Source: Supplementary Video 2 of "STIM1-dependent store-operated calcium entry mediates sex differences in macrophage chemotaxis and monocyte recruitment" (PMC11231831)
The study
The authors grow macrophages from the bone marrow of male and female mice, film them in a gradient of the chemoattractant complement C5a, and test how sex, inflammatory state and the store-operated calcium entry gene STIM1 bear on their migration.

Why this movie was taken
It is an example of the basic migration assay, here with cells from females; Video 1 is the male counterpart. Cells sit on fibronectin in the central chamber of a µ-Slide, with 20 nM C5a in one side reservoir. The caption gives neither genotype nor activation state (probably wild-type, untreated), nor which side holds C5a. Left panel: unlabelled transmitted light, 10x objective. Right panel: the same field with FastTrack AI tracking; red numbers appear to be cell identifiers, yellow marks detected positions and coloured lines tracks. There is no fluorescent marker. Images every 2 min; the printed clock (apparently h:min) runs from 00:00 to 07:22. Scale bar 50 µm.

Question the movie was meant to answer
How do these cells move in the C5a gradient, how far, and is there any preferred direction?

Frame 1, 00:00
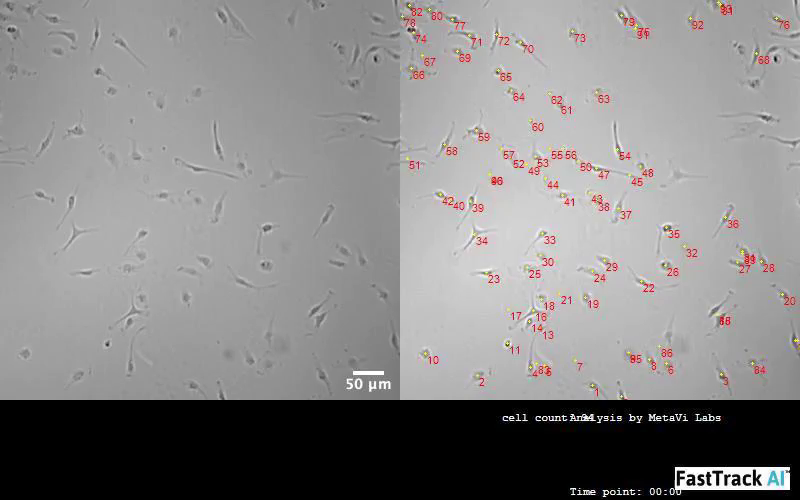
These are macrophages grown from female mouse bone marrow, adhering to fibronectin, probably through integrins, and exposed to a C5a gradient. From other work, C5a binds C5aR1, a Gi-coupled receptor. Its signalling through PI3K and Rac drives Arp2/3-dependent actin protrusion at the front, while RhoA and myosin II retract the rear. The receptor can also trigger phospholipase C, emptying calcium from the ER. STIM1 senses that loss and opens Orai channels, the store-operated entry the study is concerned with. Calcium is not reported here, so the movie can only show the outcome: whether cells polarise, how far they crawl, and whether their paths share a direction.

At the start the cells are attached, sparse and mostly separate, so many have free substrate around them. Their shapes are mixed: some are compact, many are spindles with a long process, one stretching roughly 110 µm, and a few have three arms, suggesting competing protrusions. Their long axes point in many directions, so no common alignment to the gradient is evident. Shape alone cannot tell a leading process from a trailing tail, and no paths exist yet. The long spindle carries several identifiers, so the tracker's count is not a strict cell number.

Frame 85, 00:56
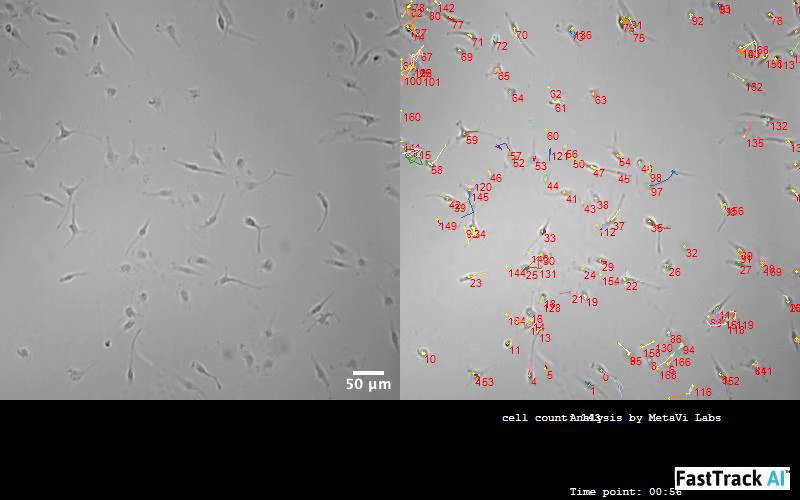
Some macrophages have begun to crawl, while others stay anchored. Cell 0 is fastest, its body moving roughly 50 µm, near 1 µm/min net. Cell 97 covers nearly as much, and 22, 23, 58, 59 and 70 each move about 20–40 µm; 70 carries its body to the edge of the view. Behind 22, 59, 70 and 97 a long thin process now lags, which identifies these as trailing tails, as shape alone could not. The far end of 59's tail stays put while its body moves off, so rear adhesions are probably slow to release and the body advances before myosin-driven retraction catches up.

Cell 35 behaves differently. Its long process was there at the start, hardly changes length and never moves at its far end, while the body rocks from one side of its junction to the other and ends roughly 30 µm from where it began. That process is a tether, not the wake of a run. The spindle first measured near 110 µm has shortened to about 85 µm with little travel, and three-armed cell 34 has rearranged its arms almost in place, so remodelling shape need not mean migrating.

Cells 0, 22, 23, 35, 59, 70 and 97, and 58 partly, shifted toward the same side of the chamber, and hardly any went the other way. Cells 10, 11 and 26 barely moved, arguing against stage drift. A shared bias is likely, but the C5a side is unknown. Identifiers multiplied without a matching rise in visible cells, so many short or zigzag tracks probably reflect detection jumps.

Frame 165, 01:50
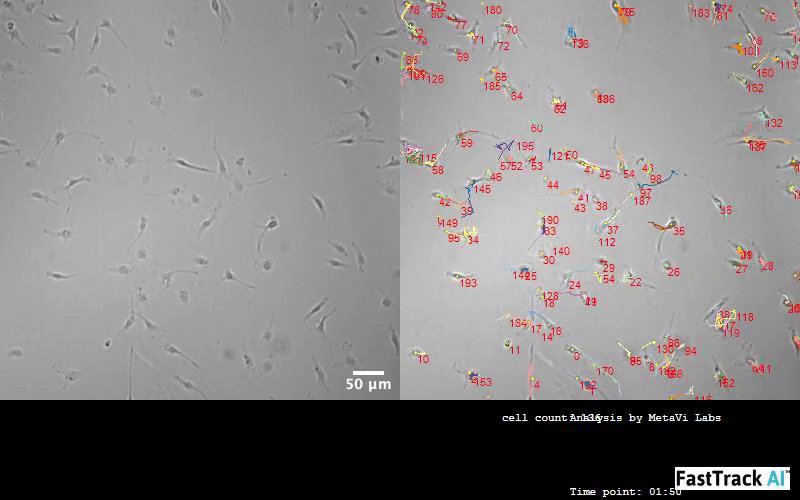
The macrophages now separate into persistent crawlers and cells that change their minds. Spindle 135/137 goes farthest, its body sliding roughly 65 µm along its own long axis while a thin tail stretches out behind it. Cell 0 has kept its heading for another 55 µm, near 1 µm/min. Cell 24 moved about 30 µm, leaving a curved tail, and 23, now 193, crept on. Cell 35 instead reversed, its body swinging about 35 µm back across its junction while the far end of its long process stayed almost fixed. That end probably remains held by adhesions while Rac-driven protrusion shifts to another side of the body, so a tethered cell can lose its polarity without letting go.

Cell 22's body stalled as its tail shortened, consistent with late rear retraction. Cell 4 crawled out of view crosswise to the earlier heading, leaving a process over 80 µm long, while 11 and 26 stayed put. The body of 70 is out of view; only its tail remains, drawn along the earlier heading.

The shared bias holds but is not universal: 135/137, 0, 24, 193 and 47 support it, while 35, 41, 54 and 4 do not. A cue read by some cells and lost by others would produce this mixture; random turning alone fits less well.

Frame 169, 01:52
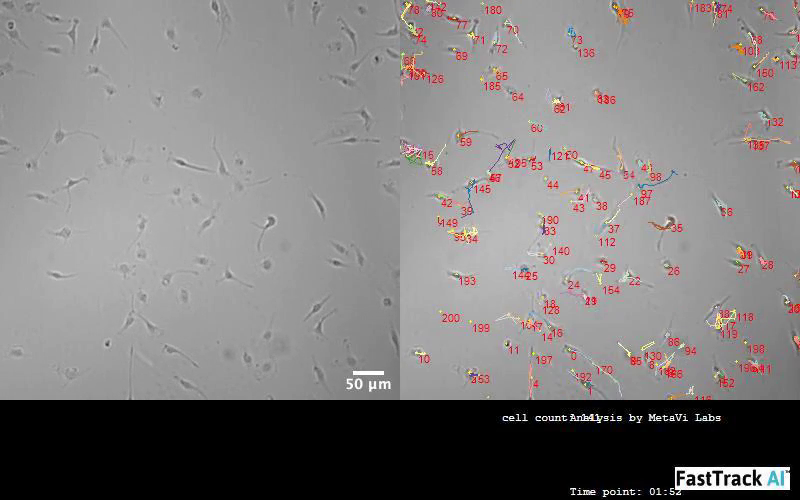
The macrophages hold their positions and shapes over this interval, as expected for slow, adhesion-limited crawling: at the 0.5–1 µm/min measured earlier, a body would advance only 1–2 µm in the two minutes on the clock, near the limit of this 10x view. Cell 35 still has a compact body and a long process anchored at its far end. Its rear adhesions therefore show no sign of letting go, and its reversal neither clearly continues nor ends. Cell 22 keeps its tail, and 11 and 26 remain in place.

The one large displacement, track 57, spans roughly 60 µm, which would require about 30 µm/min. No macrophage body makes that journey in the unlabelled view, so the track has probably jumped to the neighbouring cell near 46. Identifiers 199 and 200 likewise appear where no clear cell has arrived. Such jumps would inflate speed and path length, and this interval adds no evidence for or against chemotaxis.

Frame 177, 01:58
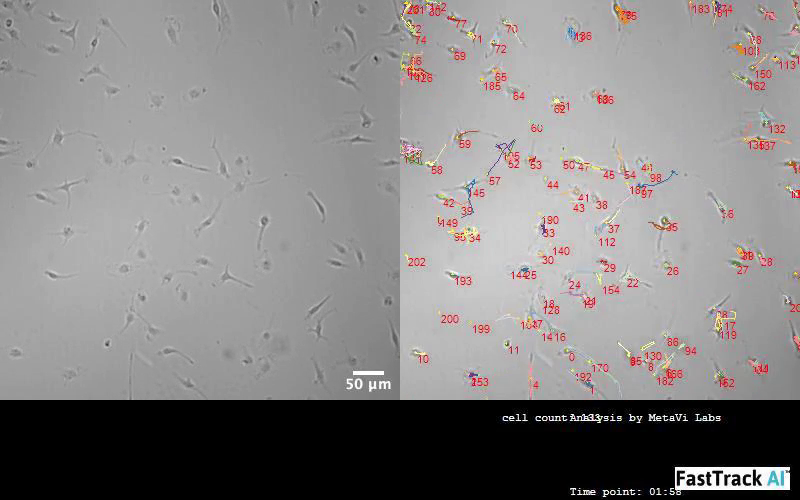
Most macrophages remain nearly stationary over these six minutes, but cell 35 is repositioning over its own anchored tail. Its body shifts sideways by roughly 5–10 µm, about 1–2 µm/min, while the far end of the process stays put, so the hooked junction between body and tail straightens. The shift goes against its earlier reversal, which has therefore at least paused. Myosin tension along a tail still gripped by integrins could pull the body into line, or a new Rac-driven protrusion could be carrying it there. At this magnification no lamellipodium is resolved to separate the two.

Spindle 135/137 interrupts its long run: its trailing tail shortens by about 15 µm while the body slips back by roughly 10 µm. Rear retraction and forward travel are thus not locked together. Cell 0 creeps on by about 7 µm along its heading. Cell 22 still keeps its tail, 26 holds its place, and three-armed cell 34 has not settled on one front.

Several identifiers vanish, including 46 and 197, without a matching loss of attached bodies, so the falling count does not indicate death or detachment. So short an interval says little about C5a direction.

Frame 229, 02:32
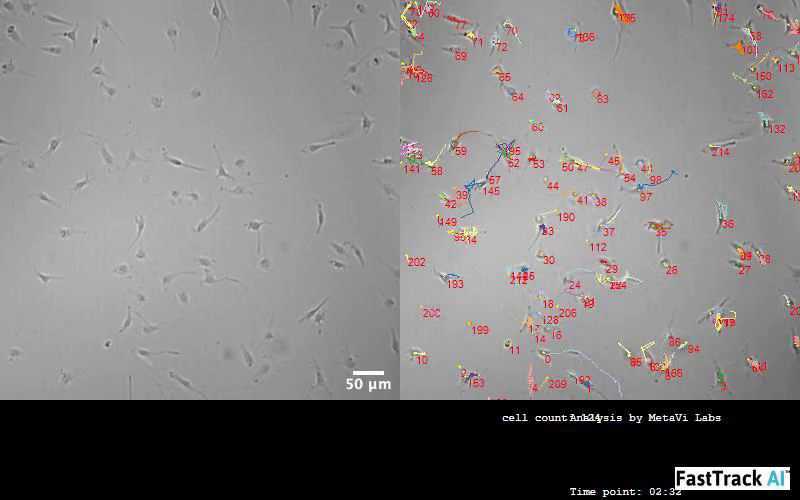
Several macrophages have converted their polarity into sustained travel. Cell 0 advanced another 35–40 µm, about 1 µm/min, with a long trailing tail, and cell 22 has broken its stall, its body crawling about 25 µm while its process trails. The fastest is spindle 135/137, whose body recovered from its slip and slid roughly 70 µm along the long axis, about 2 µm/min; the outline as a whole moved nearer 50 µm, because the body travelled forward within it. The tracker lost this cell and now apparently calls it 214, so its path is split and its persistence under-recorded.

Cell 35 has instead spread sideways across the top of its tail, making a T, while the far end still holds. Two opposed Rac-driven protrusions probably compete there, so the body shifts only 15–20 µm.

Cells 0, 22, 214 and, more modestly, 193 and 35 all shift toward the same side, continuing the earlier bias. Branched cell 145 moved the opposite way, and 26 and 11 stayed put, which argues against stage drift. Chemotaxis to C5a is plausible, though its side is unknown.

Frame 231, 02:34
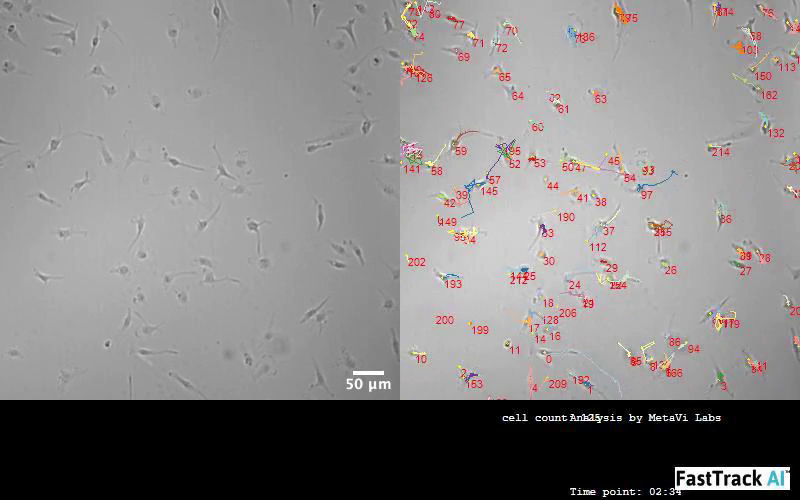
The macrophages hold their polarity and attachments over these two minutes, with no clear net crawling. That fits their earlier pace of about 1 µm/min, which would carry a body only about 2 µm. Spindle 214 keeps its stretched form, and 22 and 0 keep their trailing tails. The travel seen over the previous half hour therefore neither clearly continues nor stops.

Cell 35 is still a T, with its tail held at the far end and neither lateral arm clearly winning. Its label is now doubled, but no second body has arrived and no rounding or cleavage is visible. The tracker has probably detected two parts of one spread cell, so this is not evidence of division.

Near 45, a new straight track segment of roughly 25 µm has no matching body movement and is probably another identity jump. The relabelling beside 97 likewise lacks a cell arriving or leaving. The case for C5a-directed migration is unchanged.

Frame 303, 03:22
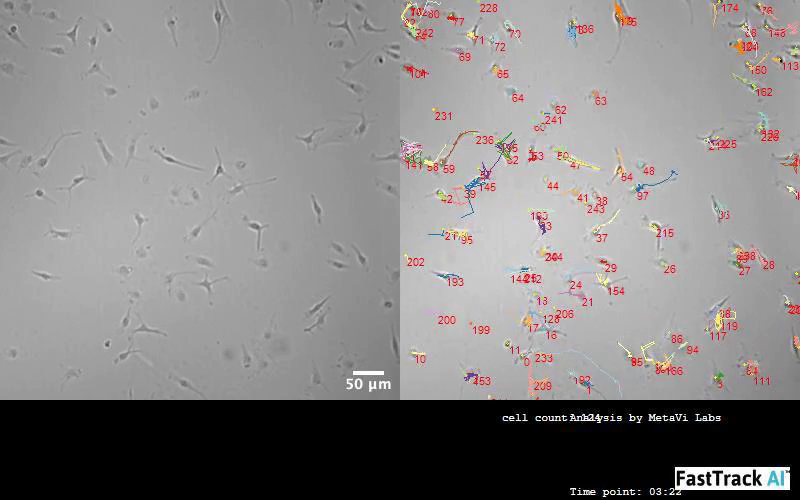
Several macrophages keep one front long enough to travel, while others lose their polarity. Cell 59 advanced about 35 µm, roughly 0.7 µm/min, drawing a long curved tail behind it. Cell 0 covered about 25–35 µm with its tail still trailing, and 37 crept about 15 µm.

The recent travellers 22 and 214 have shortened and become multi-armed, with little net advance. Competing Rac-driven protrusions have probably replaced their single fronts, so a sustained run can end in branching as well as reversal. Cell 35 still grips the substrate at its tail end with no lasting advance; its doubled label has collapsed to 215 on the same body, supporting a detection split rather than division.

Cells 59, 0, 37 and, modestly, spindle 47 moved toward the side favoured earlier, while 11 and 26 stayed put. The bias gains some support, but the stalls suggest the C5a cue, if it is acting, does not keep every cell polarised.

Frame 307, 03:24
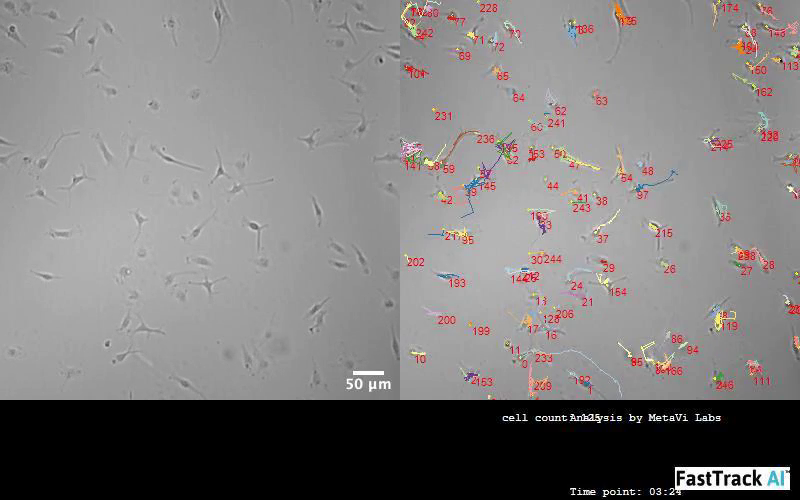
The macrophages keep their existing polarity and adhesions through these two minutes, and no body shows net travel that can be distinguished from noise. Cell 59 still trails its long curved tail, so the rear that lagged during its recent run has not retracted. Cell 37 and spindle 47 also stay extended, while 154 keeps several arms with no single front winning. Cell 215, formerly 35, remains gripped at its tail end. Persistent integrin attachment at these rears is probable, but adhesions cannot be seen here.

Identifiers 30 and 244 separate, and new track segments of roughly 25 µm appear beside 243 and 200. Real movement would require about 12 µm/min, yet no macrophage body makes such a journey in the unlabelled view. These are probably detection jumps, not sudden bursts of crawling or a division. The interval neither strengthens nor weakens the directional bias.

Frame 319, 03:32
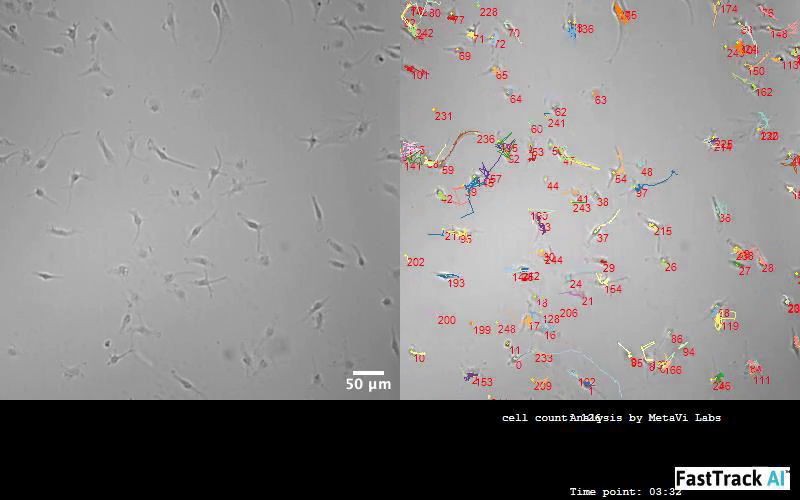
Cell 215 tilts the contest between its opposed protrusions without yet leaving its place. Its T shape gives way to a slanted, drawn-out body, extended by roughly 10–15 µm away from the tail, whose far end still holds. One side has probably gained Rac-driven actin assembly while the other weakened, and tension against the anchored tail could also draw the cell into line. The body's centre has hardly advanced, so this is a new lead, not a run, and it may not last. The extension points partly toward the side favoured earlier.

Cell 0 is the one clear crawler, its body advancing about 12 µm in these eight minutes, roughly 1.5 µm/min, mainly along its long-held heading, with a tail still stretched behind. Its front has therefore kept its advantage over the rear, as 215's has not.

Cells 59, 37 and 193 keep their long axes without clear travel, and 26 stays put. Cell 154 remains branched, with no arm taking over.

Identifiers 30 and 244 come back together without two bodies meeting, supporting the earlier reading of a detection jump. The older paths of 62 and 209 also drop out while attached bodies remain, so these shortened tracks do not mean that cells stopped or detached.

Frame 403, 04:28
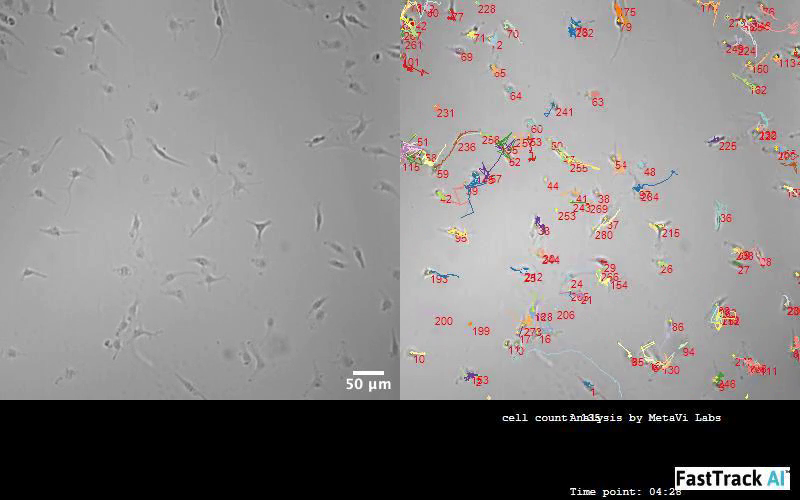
The macrophages mostly remodel over this hour, with few sustained runs. Cell 215 is back to a T: its slanted lead has collapsed, and opposed arms spread again above its tail with almost no body advance. Neither Rac-driven protrusion has won lastingly, although the tail now looks somewhat shorter.

Cell 193 is the clearest mover, its body advancing nearly 30 µm, about 0.5 µm/min, toward the side favoured earlier. Cell 59 barely advanced, but its long curved tail shortened and straightened, consistent with delayed myosin-driven rear retraction after its run. Cell 37 gave up ground, its body sliding about 20 µm back along its own axis, and 53 and 86 moved about 20 µm crosswise. Former traveller 214, now labelled 225, drew in its arms without starting another run. Cell 47 shortened with little travel, while 154 stayed branched and 26 held its place.

Cell 0, the most persistent crawler so far, ended its run. It lingered, repolarised and turned back, and now lies against 11, a dark round body about 10 µm across that has had no processes and has not moved all movie, probably a dead or unspread cell. Contact or debris signals may have overridden the earlier cue, but that is a guess. One long mover along the favoured heading among several stalls and turns adds only a little support for C5a guidance.

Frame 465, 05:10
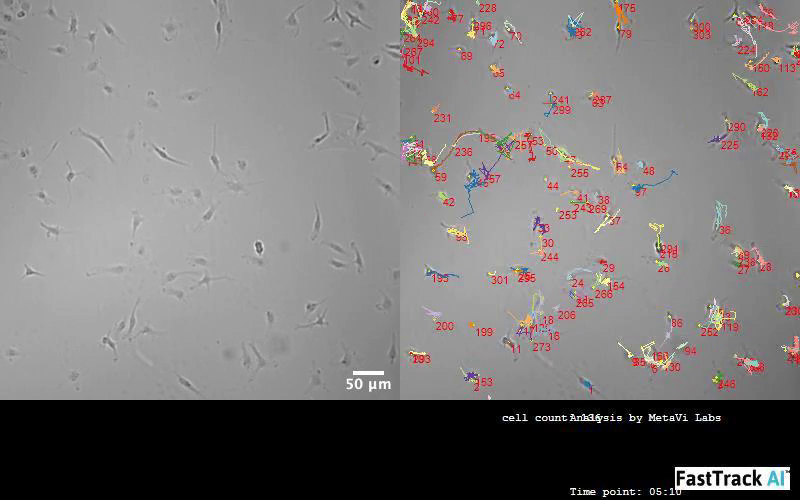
Cell 215 has given up migration and rounded, probably to divide. Its opposed arms drew in over roughly the first 20 minutes, leaving a wedge on its tail. By about 04:56 the body had contracted into a compact, refractile pear, which slid some 30 µm down its own tail and became oval beside the long-gripped end, still joined to it by a thin thread at 05:04. In mitosis, adhesions disassemble while RhoA and myosin II stiffen the cortex, which would explain this collapse; it is not a forward run. At 05:10 a slight indentation appears on one side, possibly the first sign of a furrow. Partial detachment or early death remain possible, but there is no blebbing or fragmentation.

Cell 225 shows that rounding alone is not enough: it contracted to a refractile ball from about 04:40 to 04:54, then respread into a hook without dividing. Cell 54 lengthened a thin process to roughly 50–60 µm while its body barely moved, so this is probably an extending protrusion, unlike the trailing tails left by crawlers. Spindle 52 advanced its body about 20 µm along the process already stretched ahead of it, partly toward the favoured side.

Cell 0 has closed onto the round body 11, and the two now touch. Spindle 37 shortened, while 47 and 193 made little progress. 215's slide runs crosswise to the favoured heading and says nothing about C5a guidance.

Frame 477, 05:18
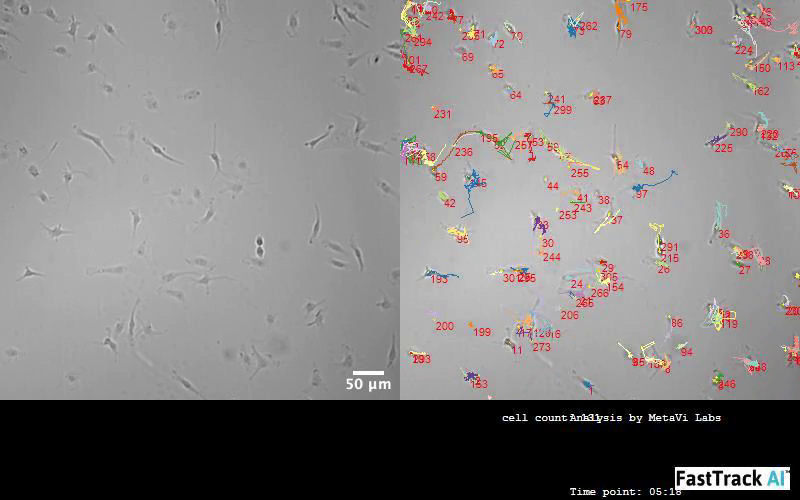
Cell 215 is dividing. The slight indentation of 05:10 becomes a clear waist by 05:12, and by 05:18 the cell forms two compact, refractile lobes of similar size, centred roughly 18 µm apart. This pace fits anaphase followed by cytokinesis, in which RhoA-driven actomyosin closes the furrow between separating chromosomes, though neither is visible here. The even split and lack of blebbing argue against death. Whether the daughters have fully separated cannot be resolved, and neither has respread.

The loss of both arms and the collapse onto the tail were therefore mitotic rounding. The division axis follows the old tail, to which the rounding cell stayed joined by a thread. In HeLa cells on fibronectin, retraction at the cell edge during rounding marks the cortex and guides the spindle toward the retraction fibres (PMC4910015), so that residual attachment may have done so here. The displacement of the daughters is not C5a-directed crawling.

Cell 225 straightens from a hook into a spindle of roughly 55 µm with little net travel. Cell 54 keeps its long process.

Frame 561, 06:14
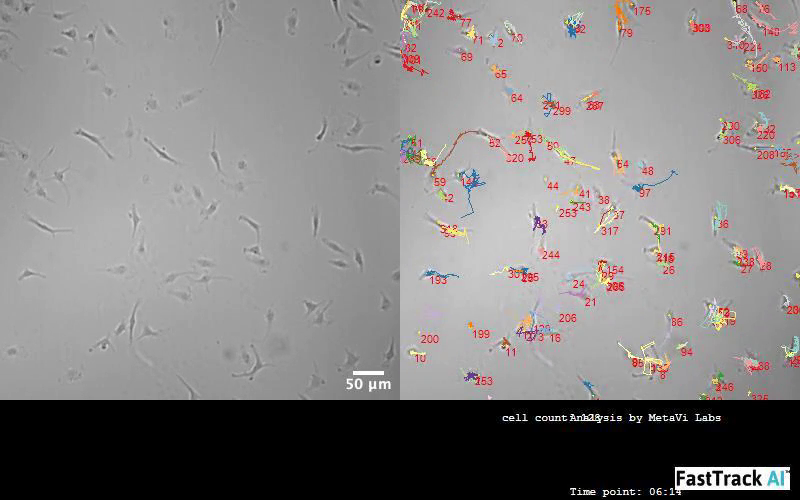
Cell 215's division has produced two attached cells. Over about 20 minutes after 05:18, the refractile lobes flatten and lengthen, consistent with integrin adhesion and Rac-driven spreading returning as mitotic rounding ends. By 06:14 the daughter at 291 is a bent spindle that has reoccupied the mother's old position, while its sister, at 215, lies beside 26. Their bodies are roughly 40 µm apart, so separation now looks complete, though crowding with 26 blurs the second outline. These labels now fit two cells. The daughters move apart along the division axis, probably by crawling or traction between them, so this is not evidence of C5a guidance.

Elsewhere, a flat, spread cell near the field edge repolarises into the spindle of roughly 70–75 µm labelled 208: between about 05:42 and 06:02 it narrows to a single axis and its body slides some 20 µm or more inward. Star-shaped 95 (now also 318) draws out into a spindle of about 75–80 µm and shifts nearly 20 µm, so one polarity axis has replaced several arms. Cell 225, relabelled 306, instead contracts into a short crescent. Cell 0 stays joined to the round body 11, which moves only a few micrometres with it. Cells 193 and 54 barely travel.

Reshaping still exceeds sustained migration, but 208, 95 and, modestly, 145 all shift toward the side favoured before, so the directional bias persists.

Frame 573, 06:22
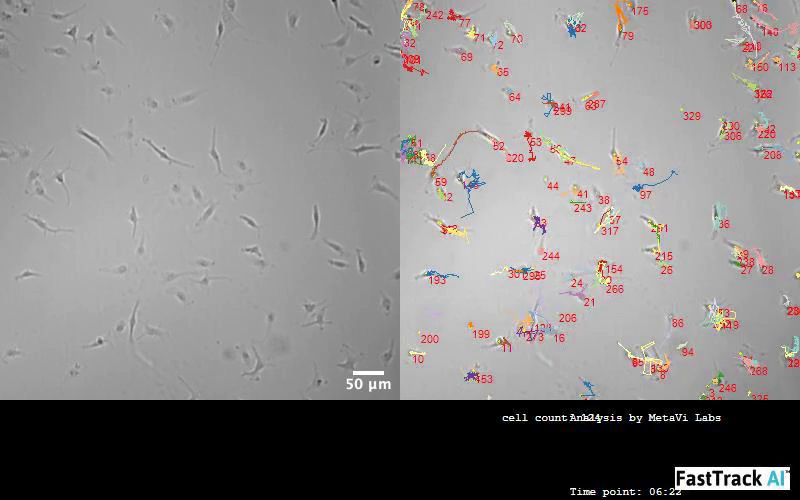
Most macrophages hold their polarity and position over these eight minutes, but a few keep remodelling their processes. The spindle at 208 shortens by roughly 20 µm, from about 73 to 53 µm, as its inner end draws back and its body thickens, with little net travel. Local actin disassembly and myosin II contraction, with that end's adhesions releasing, would explain it, so this looks like retraction of a front rather than a run.

The sisters from the earlier division stay attached and apart. Daughter 291 remains elongated, and its process toward its sister looks shorter, while 215 stays beside 26. Neither rounds up again or clearly crawls farther, so their initial separation has not yet become sustained migration.

Cells 54, 193 and 47 show no clear advance. A compact, refractile cell comes into view at the field edge beyond 208. Label 329 appears over bare substrate, and 215's duplicate, 253 and 250 vanish without a matching loss of bodies, so the changing count reflects detection, not detachment or death. Directional evidence is unchanged.

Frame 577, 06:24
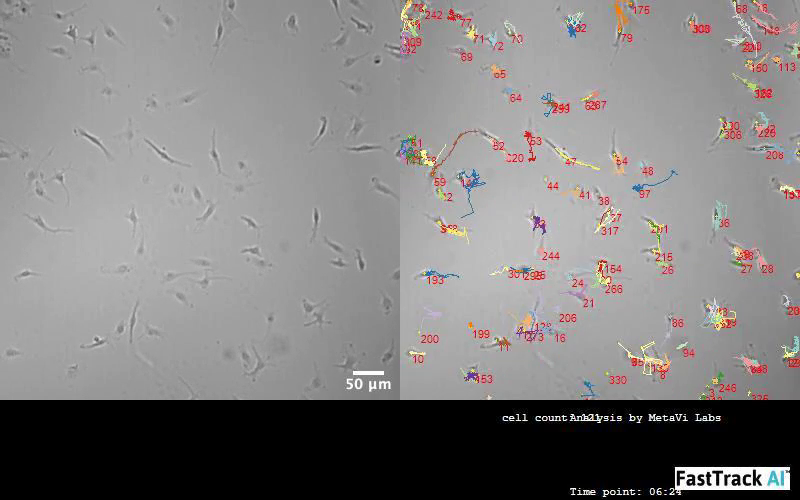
The macrophages keep their polarity and attachments over these two minutes, with no body travel that can be separated from noise. At the 0.4–1 µm/min seen in earlier runs, a cell would cover only about 1–2 µm. Cell 193's label shifts by a few micrometres toward the side it favoured before, too little to call renewed crawling. Spindle 47 stays drawn out along the same axis and 54 keeps its long process, so neither shows rear retraction or a new front. The sisters 291 and 215 remain attached and apart, with no further separation visible.

The long spindle at 47 loses its second identifier while its body persists whole, which fits one elongated cell having been detected as two. Labels 243 and 329 also vanish and 330 appears without a clear cell leaving or arriving. The lower count therefore does not show detachment or death, and the evidence for C5a guidance is unchanged.

